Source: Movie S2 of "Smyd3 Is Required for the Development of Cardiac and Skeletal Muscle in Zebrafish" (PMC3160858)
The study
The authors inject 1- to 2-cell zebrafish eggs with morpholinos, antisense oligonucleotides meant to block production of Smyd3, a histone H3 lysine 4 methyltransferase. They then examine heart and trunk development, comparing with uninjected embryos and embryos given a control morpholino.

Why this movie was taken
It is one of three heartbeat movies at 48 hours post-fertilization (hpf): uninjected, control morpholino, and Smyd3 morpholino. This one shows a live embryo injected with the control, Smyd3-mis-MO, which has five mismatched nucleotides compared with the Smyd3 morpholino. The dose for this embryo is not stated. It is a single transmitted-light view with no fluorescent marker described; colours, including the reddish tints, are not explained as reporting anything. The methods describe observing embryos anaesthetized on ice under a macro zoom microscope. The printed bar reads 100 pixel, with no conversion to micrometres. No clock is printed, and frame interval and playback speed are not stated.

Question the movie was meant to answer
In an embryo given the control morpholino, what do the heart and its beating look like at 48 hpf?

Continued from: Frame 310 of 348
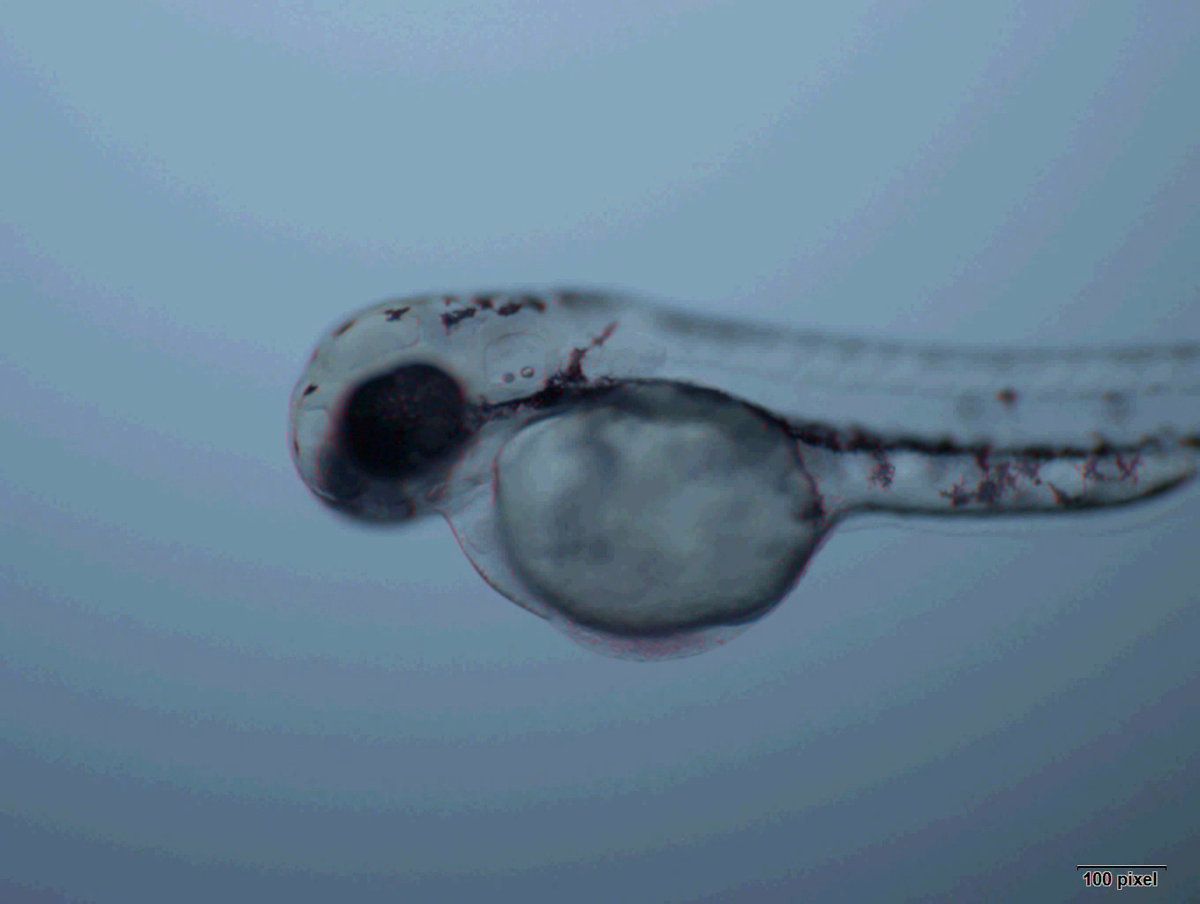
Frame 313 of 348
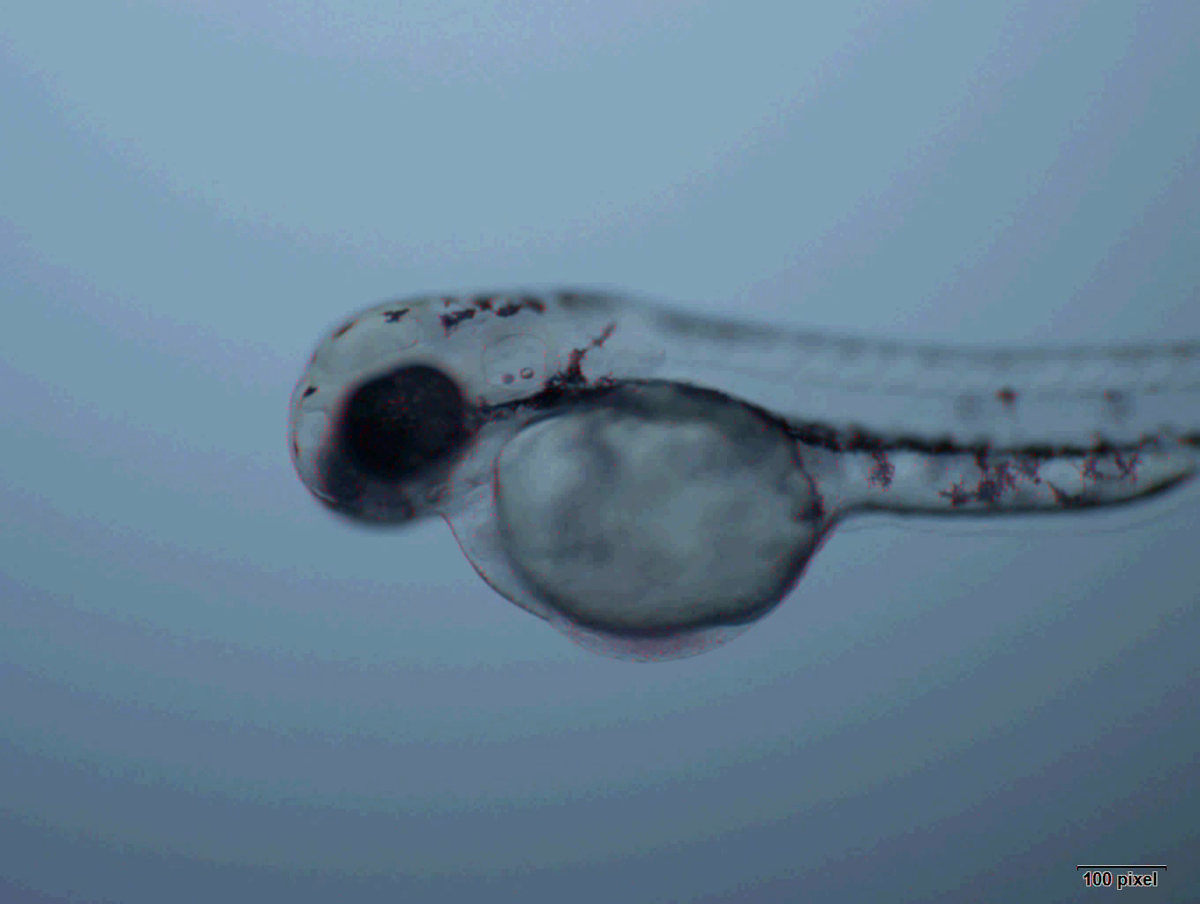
The ventricle stays empty across these four consecutive frames and is about to fill. The outer pericardial sac is pale throughout, with only a slight darkening at frame 313, while the rounded grey patch beside the yolk is dense. That suits the end of the quiet part of the cycle, with the atrium full and its contraction about to load the ventricle. The previous filling began near frame 298, 15 frames before the end of this interval, so the next is due.

The few scattered dots toward the outer wall do not form the dense speckle of a filled chamber, so they are not evidence of blood arriving yet.

The pericardial wall and the blood layer under the yolk keep their shape.

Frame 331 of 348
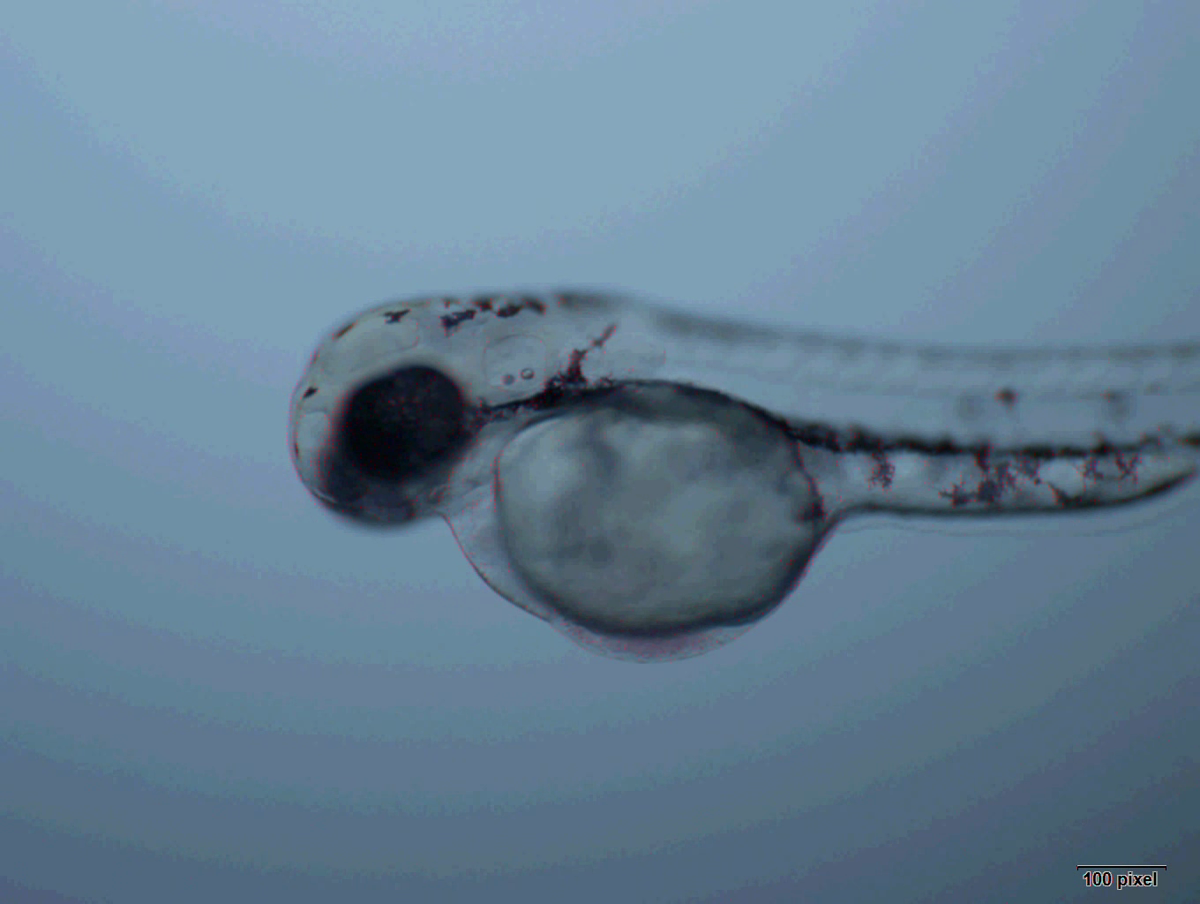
The heart completes another beat. The ventricle fills at frame 314, stays full until about frame 318, is clear by frame 320 and begins to fill again at frame 331. The outer pericardial sac is grey and speckled in the first of these phases, pale in the second and darkening again at the end, while the eye, otoliths and yolk edge stay fixed. The two fillings are 17 frames apart.

While the ventricle is empty, the heart's curved lower outline sits inward from the pericardial wall and the grey patch against the yolk is distinct.

By 48 hpf, as known from other work, looping has set the ventricle to the right of the atrium, so the two overlap in a side view. The chambers still separate in time, because the outer zone darkens when the inner zone pales.

The pericardial wall and the blood layer under the yolk keep their shape, with no effusion or new pooling.

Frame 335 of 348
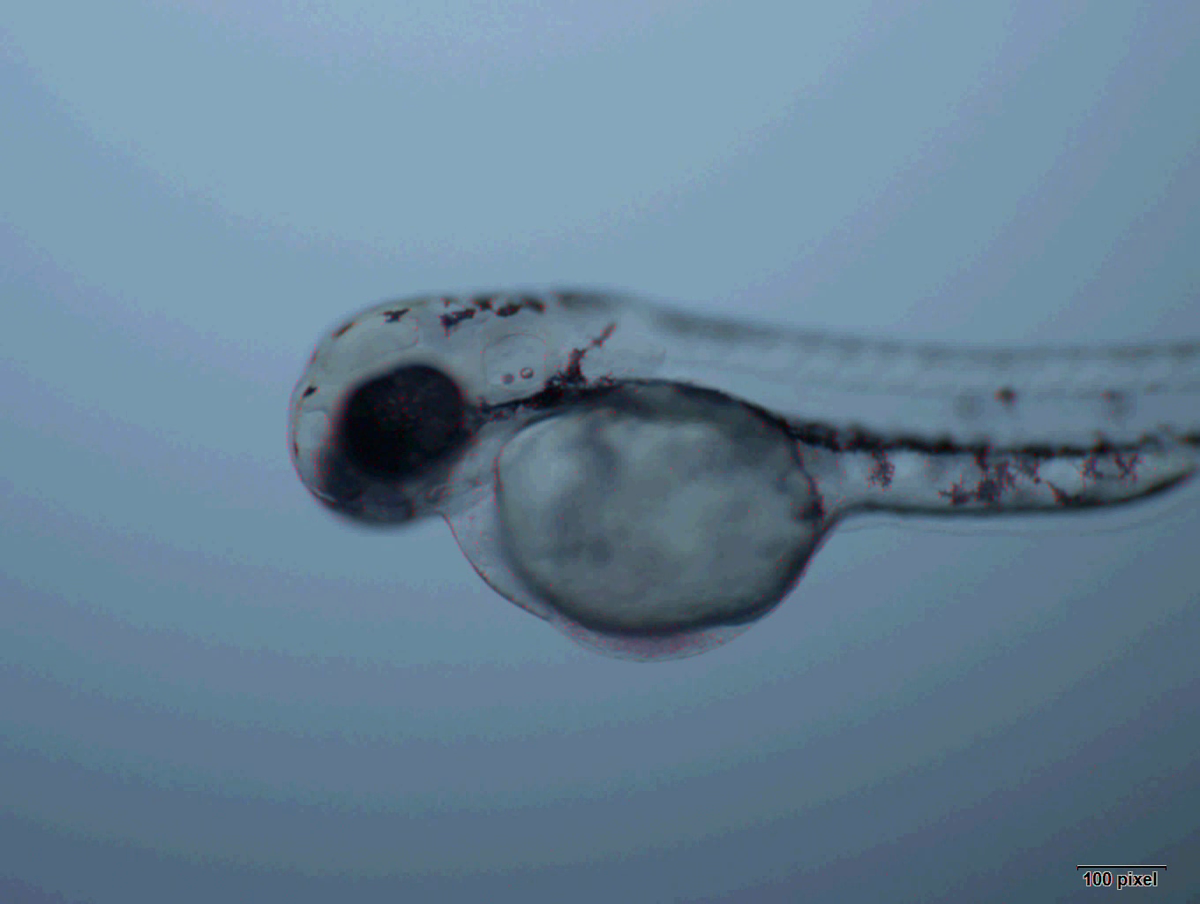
The ventricle fills with blood here and begins to empty. Filling starts at frame 331, when the upper pericardial sac, just below the head, greys slightly. By frame 332 dense speckle fills the zone out toward the pericardial wall, it persists through 334, and most has cleared at 335. The eye, otoliths and yolk edge hold still. Red blood cells entering in diastole and expelled in systole explain both the darkening and the reddening.

At frame 331 the grey patch against the yolk is still distinct. It loses its edge as the outer zone fills, so the atrium is probably passing its blood forward. Blood reaches the outer chamber last, which supports calling it the ventricle.

The pericardial wall and the blood layer under the yolk keep their shape. Because the chambers trade blood inside the sac, this says little about how much is pumped.

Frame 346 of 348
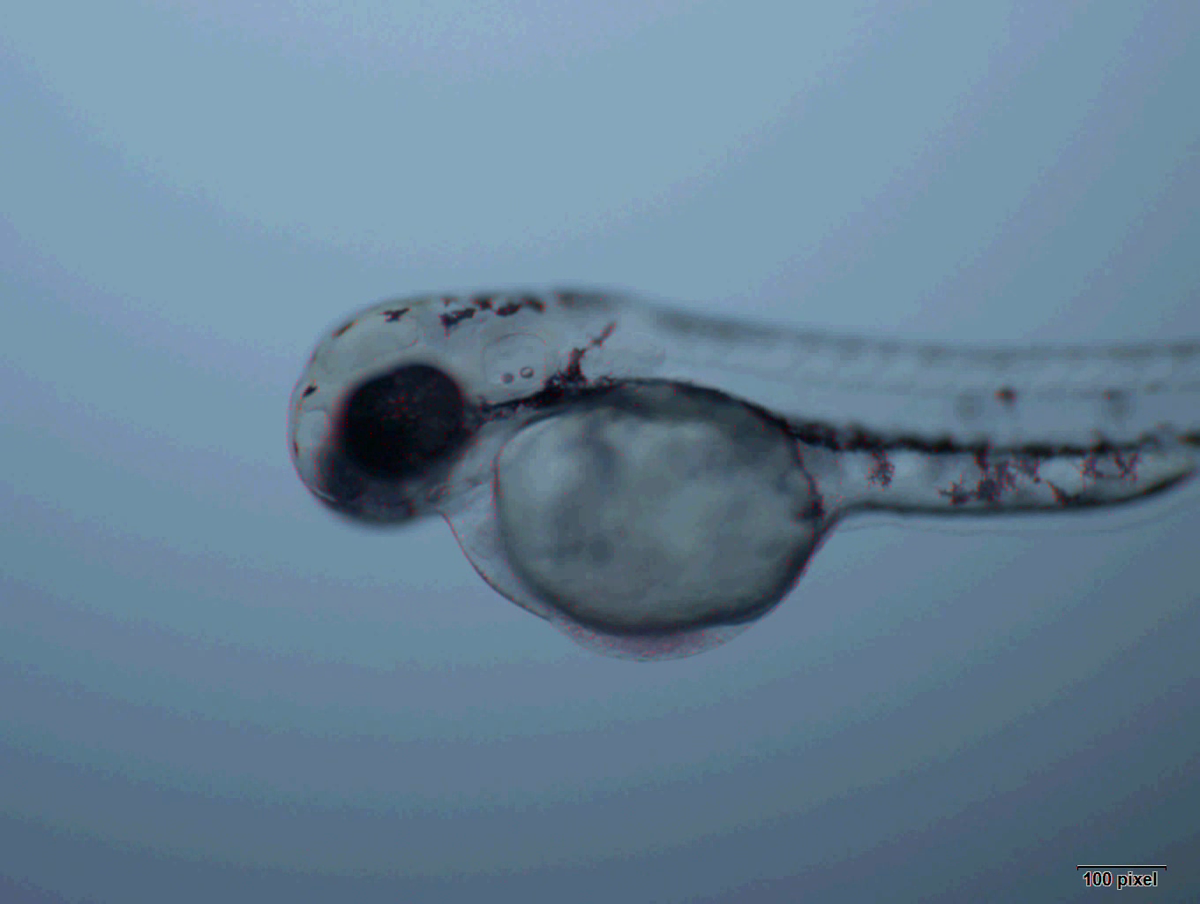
The ventricle finishes emptying and stays empty to frame 346, so this interval covers systole and the pause before the next filling. The remaining speckle thins from the outer pericardial sac through about frame 340. The heart's curved lower outline draws inward and becomes sharp, and the rounded grey patch against the yolk grows more distinct, probably as the atrium refills. The eye, otoliths and yolk edge hold still.

The blood seen in the ventricle around frames 332 to 334 does not recur here, as expected, because the next filling is due about 16 frames after the last.

The pericardial wall keeps its shallow curve and the blood layer under the yolk keeps its depth. This control-injected embryo therefore has orderly head and trunk anatomy, no visible effusion and a regularly beating heart, which fits a heart largely spared by injection. Pumping strength is not measured.

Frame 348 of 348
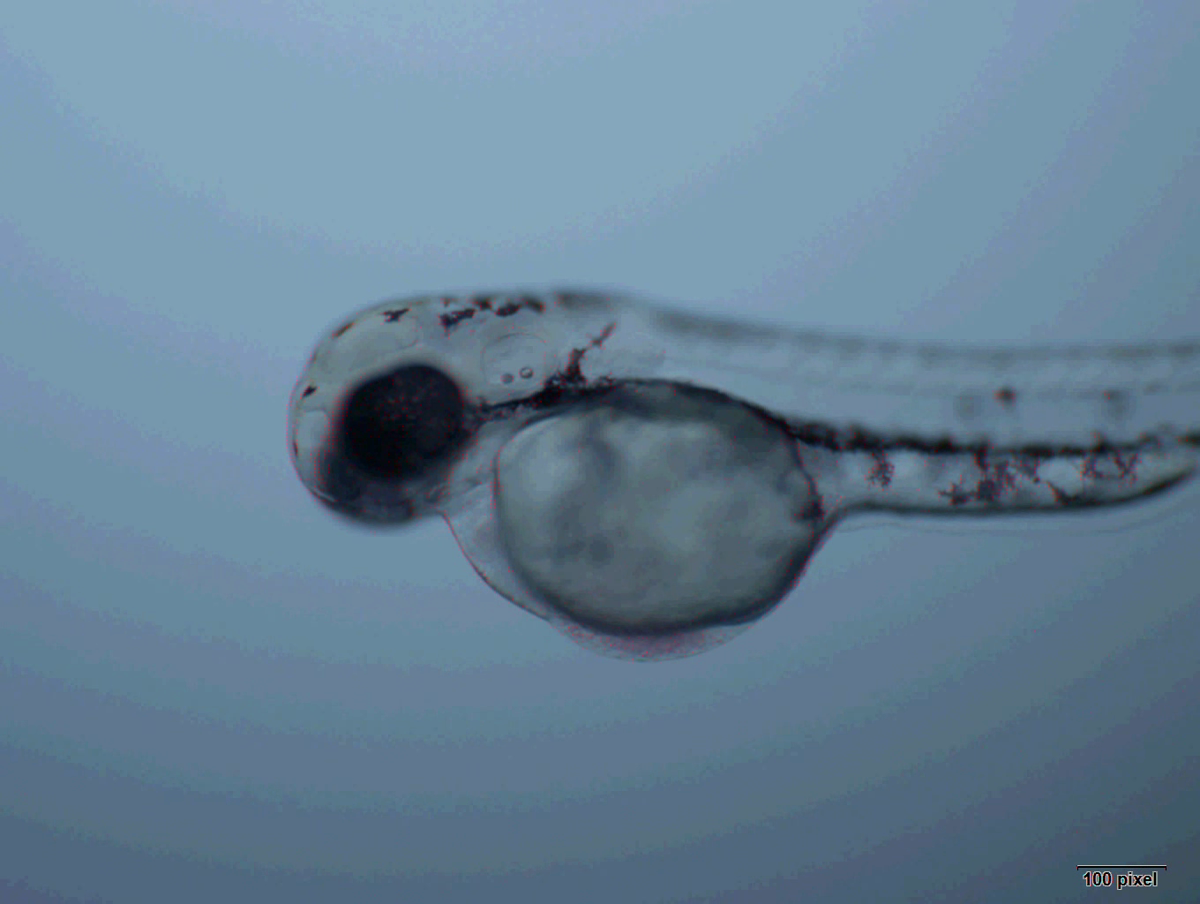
The next ventricular filling is just beginning as the movie ends. At frames 347 and 348 the upper pericardial sac, below the head, turns slightly greyer than at 346, 16 frames after the filling that began at 331. The dense speckle of a full ventricle has not yet appeared. The rounded grey patch beside the front of the yolk is distinct, probably the full atrium starting to pass its blood forward. Frames 347 and 348 are nearly the same image, so only this first step is seen.

The blood layer under the yolk keeps its depth and the pericardial wall its shallow curve.

This control-injected embryo ends as it began, with orderly head and trunk anatomy, no visible effusion and a regular beat. That fits injection alone sparing heart development, but one embryo cannot prove it, and pumping strength stays unmeasured.

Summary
The 48 hpf heart beats regularly throughout. Times are frame numbers, as no interval is given. A chamber in the upper and outer pericardial sac, probably the ventricle, begins to fill with blood 22 times, from frame 3 to frame 347. The spacing averages 16.4 frames (range 15 to 18) with no dropped beat; every third frame nearly repeats the one before, so single beats are timed only to a frame or two. At each filling the zone darkens and reddens within a frame or two, stays so for about three to five frames, then clears as the heart's lower outline draws inward. A grey zone against the yolk, probably the atrium, fades as the outer chamber fills and builds up again while it is empty. That suits the known sequence: pacemaker at the inflow, atrial contraction, conduction delay, ventricular contraction. The granular layer under the yolk moves toward the heart in pulses, so it is venous blood in circulation. The pericardial wall keeps its shallow curve and the blood layer its depth, so no effusion or new pooling develops. The eye, otoliths and trunk stay still, which fits anaesthesia.

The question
The movie answers most of it. It shows a control-injected embryo with orderly head and trunk anatomy, an unswollen heart region, a regular beat, two zones that fill in turn, and blood returning to the heart. Clear beats run across frames 127–140, 149–169 and 314–335. The rate per second is not known; at 30 frames a second in real time it would be about 1.8, near the 1.7 reported at 48 hpf (PMC2773122). In the companion movies the uninjected heart takes about 17.3 frames per beat and the Smyd3 morphant about 26.4. All three files repeat every third frame, so they were probably recorded alike. If so, this control beats close to the uninjected rate and the morphant is markedly slower. The morphant also has a ballooned pericardial sac, which this control lacks. Chamber size, wall thickness, looping and stroke volume cannot be judged, and one embryo cannot represent its group.

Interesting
First, the blood under the yolk moves in pulses locked to the beat. It is fastest around ventricular filling and the frames after it, and almost stops late in the period when the ventricle is empty. Perhaps the atrium draws blood as it relaxes and stops when full. I am fairly sure of the pulsing and unsure of the cause. High-speed imaging of gata1:dsRed blood cells with a myl7:GFP heart would tell.

Second, the chambers trade blood while the pericardial wall barely moves, so a still sac says nothing about stroke volume. The grey patch against the yolk is probably the atrium, but thickened ventricular wall could add to it. Confidence in the chamber names is moderate. A myl7:GFP heart imaged at a known frame rate, with both chambers outlined, would test this.

Third, a few isolated dark spots lie midway up the flank, away from the main pigment rows, one sharp and others blurred. They could be melanophores, derived from neural crest, beginning a lateral stripe, with the blurred ones on the far flank. Confidence is moderate for pigment cells and low for migration. Focusing through both flanks and time-lapse of an mitfa reporter would test this.

